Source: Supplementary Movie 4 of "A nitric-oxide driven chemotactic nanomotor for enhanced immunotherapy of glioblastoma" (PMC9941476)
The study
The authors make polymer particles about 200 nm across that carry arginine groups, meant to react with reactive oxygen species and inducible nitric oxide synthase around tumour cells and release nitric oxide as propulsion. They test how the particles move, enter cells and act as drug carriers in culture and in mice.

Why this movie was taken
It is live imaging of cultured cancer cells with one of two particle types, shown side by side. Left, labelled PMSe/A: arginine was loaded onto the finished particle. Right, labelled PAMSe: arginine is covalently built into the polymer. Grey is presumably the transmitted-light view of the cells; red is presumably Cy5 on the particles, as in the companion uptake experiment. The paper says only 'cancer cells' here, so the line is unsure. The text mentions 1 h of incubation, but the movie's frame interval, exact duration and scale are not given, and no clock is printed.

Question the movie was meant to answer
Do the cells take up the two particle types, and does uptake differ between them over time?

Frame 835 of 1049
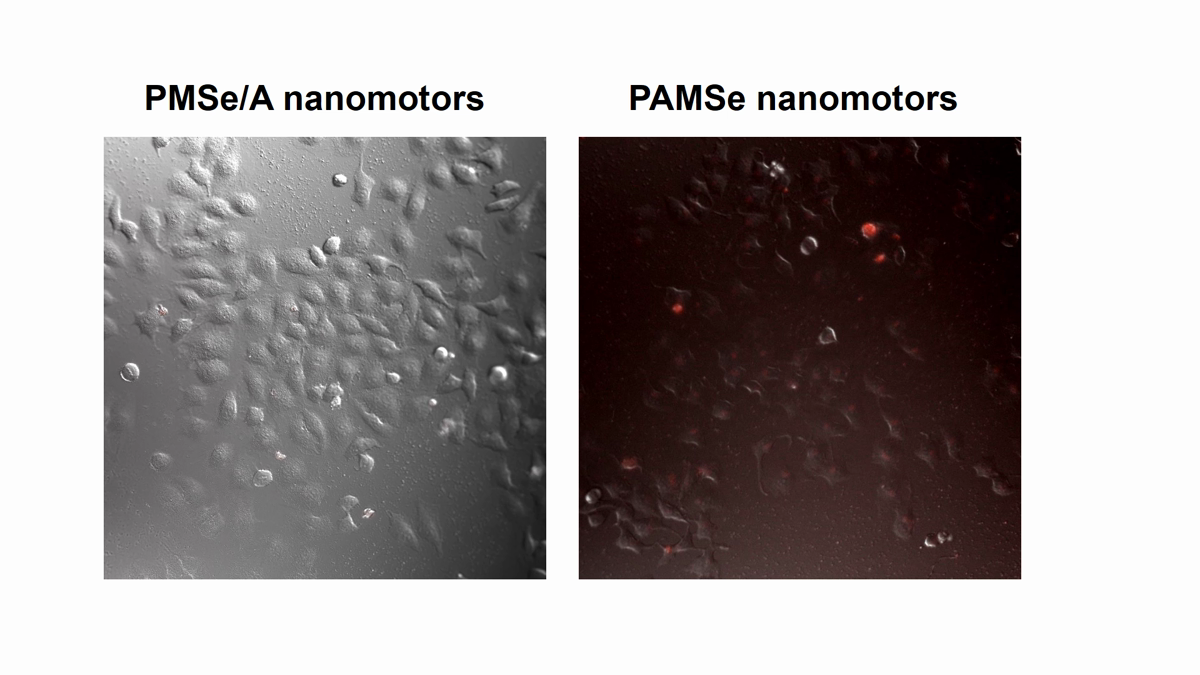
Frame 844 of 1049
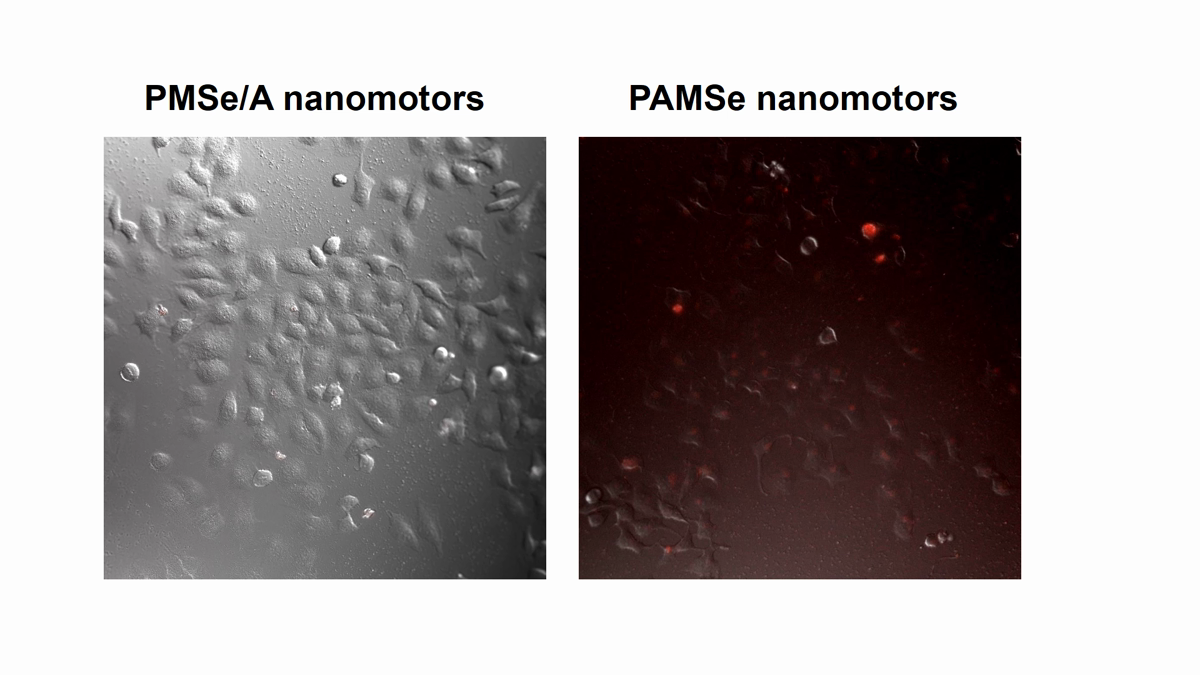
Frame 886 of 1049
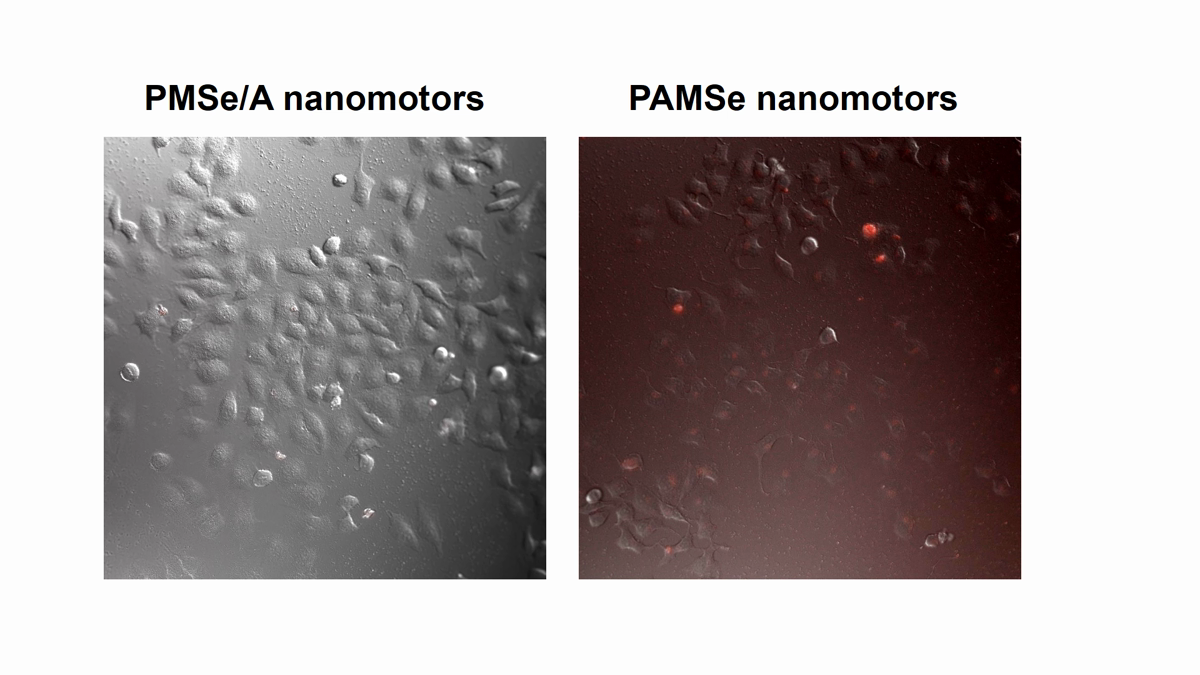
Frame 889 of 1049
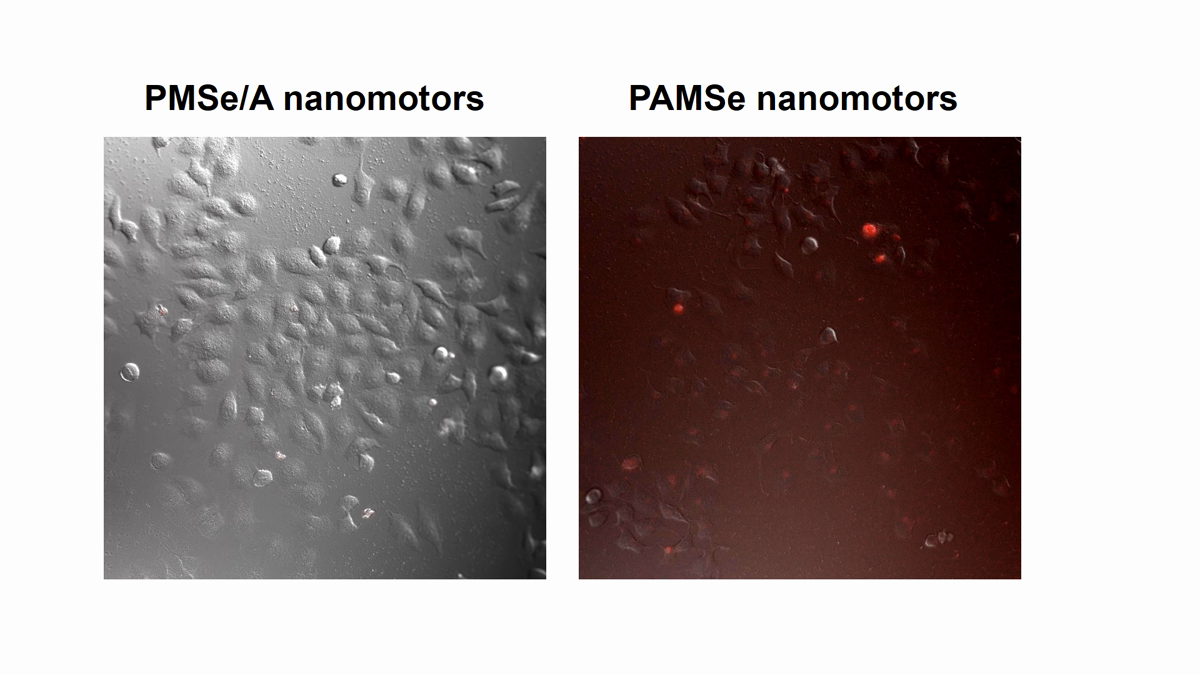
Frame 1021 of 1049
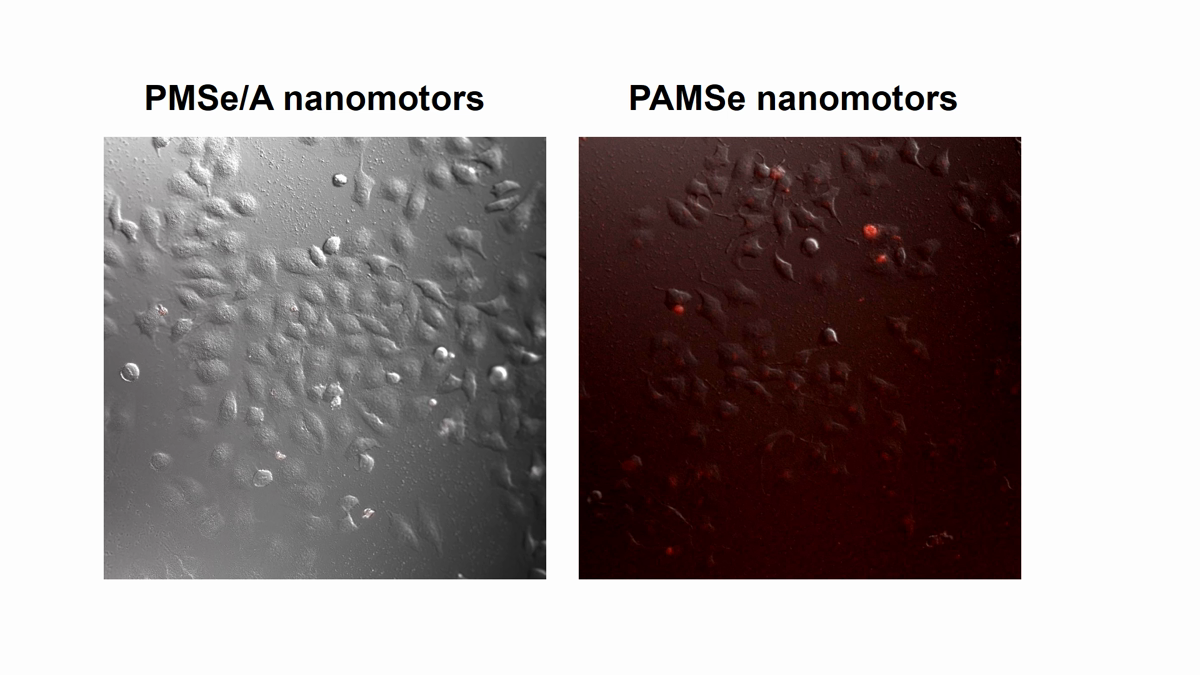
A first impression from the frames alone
A dying cell blebs unlabelled, swells a clear bubble, then loads particles about tenfold. Seen: the body splits into shiny lobes with no Cy5 above its surroundings (by 835). The lobes merge and dull while a smooth clear bubble swells (about 865-889). Its own Cy5 then climbs steadily to about tenfold by 985 and levels off, while haze and other labelled bodies hold or fall slightly. Detection steps cannot explain a rise confined to one body. Established: apoptotic cells that are not cleared can progress to secondary necrosis with membrane failure. Inference: particles or free dye enter, or bind exposed sites, only after permeabilisation, so labelling dates membrane failure. Corpses could then inflate whole-well uptake readings. This is the only clear gain of label by a single cell during the PAMSe run.

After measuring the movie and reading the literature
A blebbing dying cell suddenly picks up label
In one cell, seen once, a blebbing body stayed free of red particle label while neighbours were already picking some up, then swelled a clear bubble and, as the bubble faded, filled with red over about 15 minutes, which fits a failed outer membrane although that was not tested.

The membrane test is missing: no impermeant dye, free-Cy5 control or raw channel exists here. What follows is one cell in one movie, and one of two blebbing objects in that field.

A cell already rounded and bright at the start of the PAMSe run breaks into shiny lobes, swells one smooth clear bubble, and then takes on red label. Red above the local ring is near zero up to frame 889, though red haze already surrounds the cell. A hinge fit puts onset at frame 896, with a rise towards about 44 and a time constant of 75 frames. The bubble fades over the same frames and never becomes red.

Three bright bodies hold or fall, the haze falls, and the one intact rounded cell stays blank. A field search puts this gain at 43.7, against 16.9 for the next site. Saturation, a drifting fragment and refocusing do not explain it. A display step at 889 precedes onset, and a blip of +4 follows the step at 843, but a step cannot make a gradual rise in one body.

The first reading needs correcting. 'Tenfold' is undefined because the baseline is zero, the signal has not levelled off by 985, and living cells gained dim spots earlier. The panels play in turn: the left is still after 541, the right until 527. Matched to Supplementary Fig. 16, onset is about 42 min (inferred).

The best explanation is secondary necrosis, with dye-bearing material entering or binding what is exposed; surface adsorption is the main rival. In another cell type most permeabilised cells excluded 2000 kDa dextran, and some cyanine dyes bind proteins of permeabilised cells, so free dye or polymer is at least as likely as intact 200 nm particles. The second blebbing pair swelled blebs without clear label; its weak late gain is unreliable. Blebbing alone is therefore not enough.

The paper does not discuss it. Its Fig. 16 stills show the body unlabelled at 0.5 h and red at 1.0 h. The reply to a reviewer relies on Cy5 images and lysed wells, with no dead-cell gating described. The warning about corpses is fair for bright spots, but this body supplies about 7% of locally raised red and under 0.1% of all red; diffuse haze dominates. The nearest opened work is PMC4770755, on cyanines binding dead cells. What is new is a single time-resolved example with Cy5 nanomotors, useful mainly as a reason to add a viability dye and a free-Cy5 control.

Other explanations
1) Surface adsorption without permeabilisation (18%). For: this view cannot tell inside from outside. Against: exposed lobes stay dark for tens of frames, then a compact body fills.
2) Engulfment by, or transfer from, a touching labelled neighbour (4%). Against: its spot stays near 10 while the body passes 40; no engulfment seen.
3) Display, gain or focus artefact (3%). For: steps at 643, 657, 665, 837, 843 and 889, the last just before onset. Against: gradual over 150 frames, one body, others hold or fall, integral rises.
4) Corpse autofluorescence (3%). For: no unlabelled control. Against: the intact round cell and the second pair do not brighten comparably.
5) Other (2%). Separately, nitric-oxide 'bubbling death' as the cause of the bubble (3%): described under UV and cold (abstract); no NO readout here, and clear blebs are ordinary in secondary necrosis.

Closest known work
Nearest opened: PMC4770755 (passages): carboxylated cyanines HQ5 and 800CW label cells that have lost membrane integrity by binding cytoplasmic proteins. Same: cyanine signal in dead cells. Differs: free near-infrared dyes, induced death, PEGylated 800CW did not label. 
PMC8720079 (opened in passages): dextran influx in secondary necrosis falls with size; about 70% of SYTOX-positive cells exclude 2000 kDa. Differs: dextrans, flow cytometry.
Abstract only: PMC5216131, apoptotic cells progress to secondary necrosis through DFNA5; PMC10185131, indocyanine green and necrotic cells; PMC4480731, NO bubble death; PMC11936020, label separating from lipid nanoparticles.
Left as new: one time-resolved single-cell example with Cy5 nanomotors in which label onset follows the clear-bubble stage.

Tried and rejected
First viewed the wrong round cell at 807,246; it stays unlabelled and became a negative control (n = 1). Saturation and refocusing: rejected. Second blebbing pair as a repeat: not counted, the late +10 to +12 is not clean. PMSe/A as control: red too faint, panel frozen after 541. This body inflating the whole-field reading: rejected by its share. Searches on dead-cell nanoparticle uptake found no exact match; titles and abstracts only.

